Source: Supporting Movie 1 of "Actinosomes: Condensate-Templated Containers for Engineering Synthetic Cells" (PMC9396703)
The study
The authors work with a cell-free system. They mix the positively charged polypeptide polylysine with nucleoside triphosphates (ATP, GTP) to form liquid condensate droplets (coacervates), include purified rabbit skeletal muscle actin, and test whether the droplets can serve as templates for synthetic-cell containers.

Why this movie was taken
It belongs to a series in which total nucleotide is held constant (5.4 mM) and the GTP fraction, R = [GTP]/([GTP]+[ATP]), is varied. Here R = 0: ATP only, no GTP. Actin polymerization is triggered with a hypertonic buffer containing Mg2+ and KCl; when it was added relative to the 0 s frame is not stated. Single panel, two-channel overlay: green should be FITC-polylysine and red ATTO-532-labelled actin, so overlap looks yellow to orange (colours inferred, not stated for this movie). Probably epifluorescence, 100x oil objective. Printed clock 0 to 1230 s, 42 frames, about 30 s apart. Scale bar 3 µm.

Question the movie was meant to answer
With ATP as the only nucleotide, do the droplet's shape and the distribution of the two labels change over time, and if so how?

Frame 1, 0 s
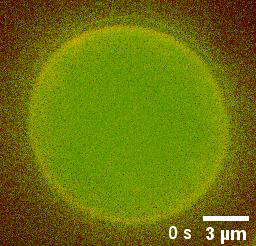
The droplet is a coacervate: polylysine chains, positively charged, are held together by the multivalent negative phosphates of ATP, and they separate from the buffer as a dense liquid. Actin is negatively charged overall, so it should be drawn to the polylysine. ATP therefore has two roles here, as the small anion that bridges the polylysine and as the nucleotide that actin binds. Mg2+ and KCl promote filament assembly, but salt also screens the charges that hold the coacervate together, and actin filaments, as long polyanions, can compete with ATP for polylysine. With no GTP, the movie asks whether the ATP droplet keeps its shape and its arrangement of components under these conditions.

At this point the condensate is still liquid-like: it is about 13 µm across and nearly circular, as surface tension would make it, and polylysine fills it almost evenly, with no vacuoles. Actin is already enriched in a shell at the interface, with a few denser stretches, while the interior is relatively poor in it. Widefield blur softens the shell, so its thickness cannot be read. Actin is probably trapped at the surface by binding polylysine there, perhaps already as filaments or bundles, but none are resolved, and the shell may predate the trigger.

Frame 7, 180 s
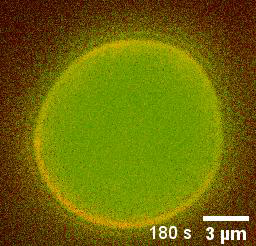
The droplet is contracting while actin becomes more concentrated at its surface. Its diameter falls gradually from about 13.0 to 12.3 µm; if it is still a sphere cut at its equator, that is roughly 15% of its volume. Salt screening may be driving water or loosely bound polylysine and ATP out of the condensate, although a focus drift could account for some of the shrinkage and for the crisper rim.

The actin shell is now more continuous, with one long dense arc and a shorter patch. Actin is probably still binding, or filaments are assembling and packing there, but none are resolved. Over the last minute both dense regions shift the same way around the edge, suggesting that the droplet or its shell turns as a unit.

The outline has flattened between those regions. A simple liquid this small should round up quickly, so the shell may have begun to resist surface tension unevenly. Polylysine still fills the interior evenly, without vacuoles.

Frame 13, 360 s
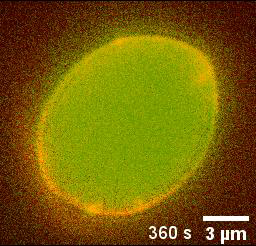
The droplet is losing its spherical shape, which suggests that its surface is now stiff enough to resist surface tension. It flattens more than it stretches: from 180 to 360 s its length stays near 13 µm while its width narrows from about 12 to 10.5 µm, and the cross-section falls by about a tenth. That favours continuing volume loss inside a shell that cannot shrink evenly, though a change in the unseen dimension leaves volume uncertain. Salt could drive the loss. So could actin itself: assembly into filaments makes actin hydrolyse its ATP within seconds (PMC9646518), and losing ATP would weaken the polylysine–ATP liquid. Nothing here reports ATP.

Actin is becoming concentrated around the two ends of the long axis, and from 300 s it forms discrete clumps there that reach slightly into the condensate. These persist, and between 300 and 330 s they shift the same way around the edge, as if embedded in a connected shell. Stiff actin–polylysine bundles could also favour a long axis with flatter sides, but no filaments are resolved. Actin signal over the interior rises as well, by roughly half, although shell above and below focus contributes to it.

Actin haze grows just outside the densest end, perhaps shell out of focus. Polylysine still fills the interior without vacuoles.

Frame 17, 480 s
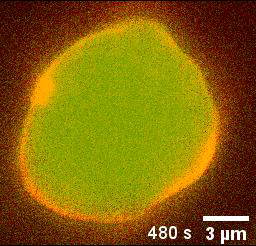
The droplet first turns as a semi-rigid body, then reorganises abruptly. Up to 420 s its long axis and at least two actin clumps rotate together by about 20°, then nearly stop. This supports an elongated shape held by a connected, solid-like shell rather than one flowing back toward a sphere.

Between 450 and 480 s the cross-section grows by roughly a fifth, the outline becomes angular with shallow indentations, and actin appears as a clump about 2 µm long on one side and a thick arc on the other. That is probably too fast for local filament growth. The droplet may have fused with an actin-coated neighbour above or below focus, compacting their shells; or it rolled, bringing a wider, actin-rich face into view. No neighbour or seam is visible, and a focus change could contribute, so the cause stays open.

Polylysine remains even throughout, so the interior may still be fluid while the shell stays uneven.

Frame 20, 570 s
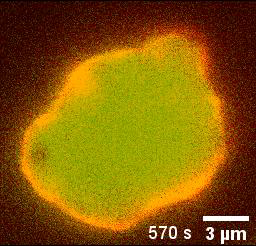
The condensate is changing from a smooth droplet into a lobed body, which strengthens the case for a solid-like actin shell that has stopped surface tension from rounding it. The outline is only angular at 510 s, but by 540 s it has clear hollows and an actin-capped lobe, and these persist at 570 s. The cross-section falls by a little under a tenth. The shell is probably buckling as the condensate loses volume, with thin stretches folding inward between thicker, actin-rich ones. Bundling of filaments on polylysine could also pull the surface in passively. A roll could mimic some of this.

The large clump, the thick arc and the lobe all shift the same way around the edge, but the clump moves furthest and ends up deeper, so the shell both turns and deforms. Actin now outlines almost the whole surface, and a second clump borders one hollow.

Polylysine still fills most of the interior. A spot about 1 µm wide, poor mainly in polylysine, lies across the rim at one end at 540 s and just inside it at 570 s. It passes the rim without denting or breaking it, so something above or below the droplet that dims its light is at least as likely as a vacuole forming in the core.

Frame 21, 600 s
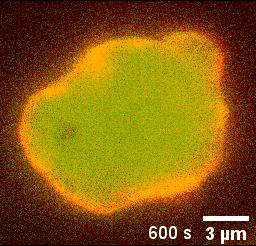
The actin shell turns as a connected, solid-like unit. The large clump, the second clump and the thick arc shift around the edge together by roughly 10–15°, with the hollows and lobe largely preserved and the cross-section nearly unchanged. The shell is therefore holding its buckled shape rather than relaxing, although the hollow between the two clumps looks a little deeper. This turn is more uniform than the previous one and is probably passive drift or convection.

The polylysine-poor spot is still present and now lies about 3 µm from the nearest edge instead of about 1 µm, a shift the shell's rotation does not explain. Since it lay across the rim at 540 s, the simplest reading is an object or shadow outside the droplet's plane, with the droplet drifting past it. A vacuole moving through a fluid core remains possible but is not shown, so the spot says little about whether the interior flows.

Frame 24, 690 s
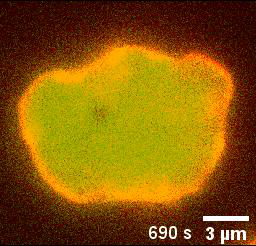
The droplet keeps its buckled shape while it slowly contracts. Both actin clumps, the lobe and the corner beside the thick arc turn together by about 15°, more slowly than before, as expected of a connected, solid-like shell. The cross-section falls by roughly 6%, mostly because the body narrows while its length holds, so loss of volume inside the shell is probably continuing; tilt could contribute. The hollows on either side of the large clump persist, so surface tension is still not rounding the droplet, although the lobe's own outline becomes rounder by 690 s.

Actin thickens inward along the arc and behind the large clump, appears enriched beneath the lobe, and its signal over the rest of the interior also rises. Actin-polylysine bundles may be building up there, but a tilted shell or shell above and below focus would look similar.

The polylysine-poor spot stays visible in every frame, keeps its size and moves about 2.5 µm further in roughly the same overall direction. That fits the droplet passing an object or shadow outside its plane at least as well as a mobile vacuole, so it is not good evidence for a fluid core.

Another actin-bearing object, probably a neighbouring droplet, reaches the edge of the field without touching this one.

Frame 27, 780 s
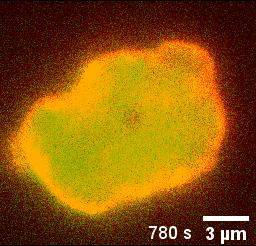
The droplet appears to have captured an actin-bearing body. This body, diffuse and probably out of focus, is separate at 720 s, reaches the shell by 750 s, and at 780 s has moved around with it, suggesting adhesion; overlap in depth remains possible. It has not visibly coalesced. This makes the earlier idea of an encounter with a neighbour at 480 s more plausible, though it does not show that one occurred.

The shell turns little until 750 s, then swings back by roughly 20° in one step, against its earlier direction, carrying the clumps, lobe and thick arc together. A reversal points to an outside push, such as flow or the new contact, and not to steady turning by the droplet. The hollows persist, so the shell still resists rounding.

Beside the contact, actin thickens inward into a new clump. This starts before the contact, so delivered actin cannot be the whole cause; local bundling or tilt could contribute.

The polylysine-poor spot barely moves at first, then travels about 2 µm further across the droplet while the shell turns. It does not grow, and remains better explained by something outside the droplet's plane than by a vacuole.

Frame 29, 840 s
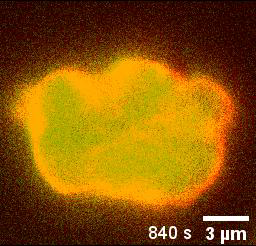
The actin shell is folding further inward while it turns. The lobe and the corner at the opposite end rotate together by about 25°, slowly at first and faster after 810 s, undoing the previous swing, so the shell still moves as a connected solid-like layer. It is not rigid throughout, though: the hollow beside the large clump narrows into a notch, and actin thickens along its other wall from 810 s, leaving a dense wedge reaching about 2 µm inward. The cross-section falls by about 5% over the same minute, so the two walls are probably being pressed together as the shell buckles around less volume, or zippered by polylysine-actin bundling; tilt could exaggerate this.

The captured body keeps its place on the turning shell, making adhesion more likely than overlap. It still bulges outward instead of coalescing, as expected if actin coats prevent fusion.

By 840 s faint oblique actin bands cross the interior, perhaps bundles in the core, or shell folds above or below focus.

The polylysine-poor spot moves toward the lobe by 810 s and at 840 s lies across the outline, in the hollow between the central lobe and the end lobe. Having crossed the droplet from one edge to another without disturbing the shell, it was probably never a vacuole, so the movie has shown no mobile object inside the core.

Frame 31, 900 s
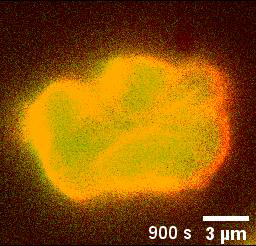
Actin appears to be dividing the condensate into compartments. The faint oblique bands seen at 840 s persist, and one becomes a well-defined curved ridge enclosing an actin-poorer zone above the thick arc. Another extends toward the bulge at the far end. They tilt with the shell as it turns back about 10°, mostly after 870 s, so they are probably attached to it. They may be polylysine-actin bundles crossing the core or shell folds above or below focus. If they are bundles, much of the core can no longer flow freely.

The notch and its dense wedge persist without clear further closure. Diffuse bulges at opposite ends, one perhaps the captured body, blend into the outline by 900 s, through flattening against the shell or tilt.

Polylysine still occupies every compartment, with no convincing vacuole. The polylysine-poor spot, of unchanged size, sits in the hollow beside the central lobe at 870 s and about 1 µm clear of the outline at 900 s, which confirms that it did not belong to the core. The apparently polylysine-poor rim on one side, with a polylysine fringe opposite, probably reflects channel offset.

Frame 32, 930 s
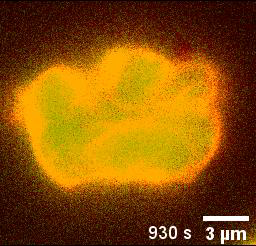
The condensate mostly drifts as one body, by about 0.7 µm with only a few degrees of turn, and the actin partitions travel with it. The curved ridge keeps enclosing its actin-poorer zone, and a small compartment at the far end, already faint at 900 s, is now more clearly bordered. This supports ridges joined to the shell in a solid-like network, though bundles through the core and folds above or below focus remain possible.

The notch with its dense wedge stays open and looks deeper because the lobe on one side stands higher. The hollow on the other side of the central lobe also looks better defined, but the polylysine-poor spot outside the droplet now lies over it and sharpens it. The cross-section is still shrinking, by a few per cent, so buckling may be continuing, or the shell may have tilted slightly.

A diffuse actin-rich bulge reappears at one end, so whatever blended in at 900 s was probably not fully absorbed. Polylysine still fills every compartment. The polylysine-poor rim has largely faded, which fits channel offset, perhaps from motion between exposures, rather than real depletion.

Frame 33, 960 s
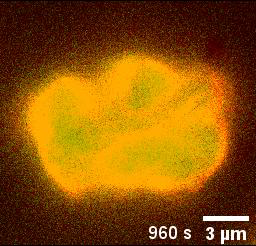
The condensate again drifts as one body, by about 0.7 µm with almost no turn. The lobes, the wedge beside the notch and the curved ridge keep their relative positions, as expected of a solid-like actin network.

Within that framework, actin-rich zones appear to widen at the expense of the actin-poorer compartments. Actin now extends across the upper part of the end lobe, the ridge is broader, and the small far-end compartment narrows to a streak. This continues the steady rise of actin signal over the interior that has run since the start, more than a sudden invasion. Bundles may be thickening as actin collects on polylysine, or the compartments may be squeezed as the network compacts. Slight defocus or tilt would also broaden these zones, so one frame cannot settle it. The hollow beside the central lobe looks hazier partly because the polylysine-poor spot has moved off it.

The diffuse actin bulge flattens into the end lobe, but it has blended in and returned before, so coalescence is not shown. The one-sided actin-dominated rim returns faintly; since it comes and goes between frames, channel offset remains likelier than polylysine loss.

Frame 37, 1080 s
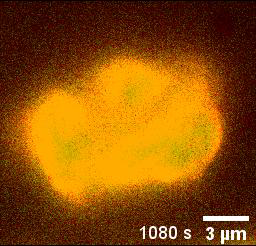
Actin-rich zones are spreading through the condensate, leaving much less actin-poor interior, while the whole body keeps contracting. The poorer zones in the end and central lobes, and the one bounded by the curved ridge, shrink progressively and by 1080 s remain mainly as small patches. The outline goes from about 13.7 by 9.2 to 13.3 by 8.8 µm, roughly 7% of its cross-section, so compaction can concentrate the actin already there but probably explains only part of the filling. Actin may also keep collecting on polylysine as bundles inside or across the faces of the droplet. Much of the actin signal has reached the top of the display range, which hides the amounts and makes the poorer patches vanish sooner, and hazier edges at 1080 s suggest that tilt or defocus adds to it.

The shell still behaves as a connected solid. Its lobes and flat side turn together by roughly 10–15° until 1050 s, then swing back by 20–25° within one step. Like the earlier reversals, this favours passive turning by flow or contact. The notch survives both turns, so surface tension is still failing to round the condensate. Polylysine persists throughout, without a convincing vacuole; the small far-end compartment fades and returns before blurring again, so its loss is not established.

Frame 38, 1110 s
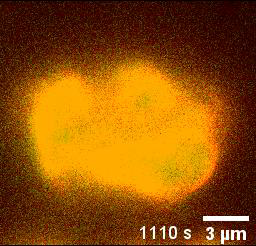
The condensate swings back as one solid-like body, by roughly 15–20° and with little drift, nearly undoing the previous swing. The end and central lobes, the flat side and the main actin-poor patches rotate together and keep almost the same spacing. Since this includes interior patches as well as the outline, the actin network probably constrains the interior mechanically along with the shell, although shell folds overlying the core would move in the same way. Rocking to and fro makes flow or contact the likely driver.

Actin filling continues slowly: the poor patches in both lobes shrink and the streak beside the curved ridge fades, probably as actin collects on polylysine in a slightly smaller body. Tilt during the turn and the display ceiling could both contribute. The far-end compartment is still recognisable beneath the rim, so it had not been lost at 1080 s.

The notch stays open, so surface tension is still not rounding the condensate. The stronger actin-dominated rim at the far end, with a faint polylysine fringe opposite, again fits channel offset better than fresh actin recruitment.

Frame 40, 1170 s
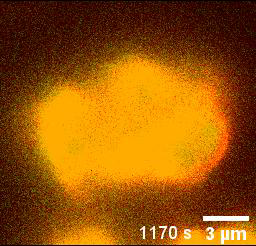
The condensate reverses again and turns as one solid-like body, now close to neighbours. The end lobe, central lobe, flat side and remaining actin-poor patches rotate together by about 15° against the previous swing, only a few degrees before 1140 s and most of it afterwards, along with nearly 1 µm of drift. The patches keep nearly the same spacing, again suggesting that actin links interior and shell mechanically.

By 1170 s two other bodies containing polylysine and actin have come into view beside the flat side. Nothing shows contact, but flow carrying the group could drive the turn. The corner nearest one neighbour has drawn out into a hazy point, perhaps a shell fold or bundle end exposed by rotation; adhesion between them is unproven.

Actin-poor patches in both lobes nearly vanish, while the far-end compartments remain. Filling therefore looks uneven, but most of the body is now at the top of the display range for both labels, so remaining differences inside it cannot be seen. The notch looks shallower and hazier at 1170 s; tilt or defocus is likelier than sudden relaxation. The thicker far-end actin rim may again be channel offset.

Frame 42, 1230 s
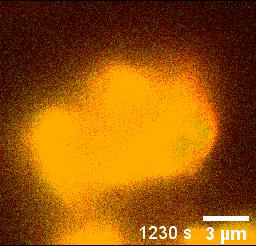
The condensate ends the movie as a lobed, solid-like body, and its corner has come nearly up to a neighbour. It turns by about 10°, mostly after 1200 s, and drifts about 0.8 µm, with lobes, flat side and far-end compartments moving together. Haze from both labels bridges the narrowed gap at 1230 s; overlapping blur could produce this, so neither adhesion nor fusion is shown.

The notch is clear again, so its haziness at 1170 s was probably tilt or defocus and not relaxation. The end lobe's last actin-poor patch is gone, though display saturation may hide a remnant, and the far-end compartments persist: filling stays incomplete. The far-end actin rim thins, then partly returns, so it does not indicate net recruitment.

Overall, the ATP-only droplet went from a near-sphere with surface actin to a smaller, crumpled body in which actin overlaps most of the polylysine, and its cross-section fell by roughly a third. Volume loss inside a stiff actin–polylysine shell probably buckled it, and bundling probably arrested the shape, though filaments were never resolved. No lasting hollow lumen formed.

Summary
Polylysine and ATP form a dense liquid through opposite charges. Negatively charged actin is drawn to the polylysine, and Mg2+ and KCl favour its assembly into filaments. At 0 s the condensate is a 13 µm near-sphere evenly filled with polylysine, with an actin-enriched surface. It then contracts unevenly: by 450 s its width has narrowed to 10 µm while its length stays near 13 µm, as actin gathers near both ends. An abrupt change between 450 and 480 s leaves it angular with a larger cross-section, and by 540–570 s it has persistent hollows and a lobe. The outline then rocks to and fro largely as one body, so the shell behaves like a solid, and the cross-section falls by about another quarter by 1110 s. Actin signal over the interior rises steadily throughout, and ridges cross the body in projection from 840 s. At 1230 s the condensate is lobed, with actin overlapping most of the polylysine. Contraction inside a stiff actin–polylysine shell probably crumpled it, but no filaments were resolved.

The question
Partly answered. The shape clearly changes: the droplet goes from a near-sphere (0 s) to a lobed body (570 s) with a deep notch (840 s), does not round up by 1230 s, and loses roughly a third of its cross-section. Actin also clearly redistributes, from a thin surface shell (0 s) to clumps and arcs (570 s), then ridges (840, 960 s) and broad overlap (1230 s). Polylysine stays throughout the body, with no lasting hollow lumen. How far actin truly enters the core remains unclear, because widefield blur, tilt, defocus and display saturation all exaggerate filling, and polylysine amounts are also hidden near the top of the display range. This is one droplet without an actin-free or GTP comparison, so the movie cannot attribute the changes to ATP.

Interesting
1. Volume loss inside a stiff shell may crumple the droplet. Its width shrinks while its length nearly holds, and hollows deepen as the cross-section falls. Actin assembly triggers ATP hydrolysis (PMC9646518), which could remove the anion that holds the liquid together; salt could act too. Confidence is moderate for contraction and low for its cause, since only one plane is seen. Three-dimensional volumes with non-hydrolysable ATP would test it.

2. Actin coats may let condensates stick without fusing. An actin-bearing body reaches the shell at 750 s and turns with it through 840 s, still bulging. Confidence is low to moderate, because depth overlap is possible and its later fate is unclear. Mixing differently labelled droplets, with and without actin, would show whether contents mix.

3. Whether the core stays fluid is unknown. The spot seen over the droplet from 540 to 810 s crosses the outline and continues outside it, so it is not a vacuole drifting in a liquid core. Later, interior actin patches turn with the outline, as a network through the core or overlying shell folds would. Confidence in a solid core is low. Photobleaching both labels in confocal sections over time would test it.

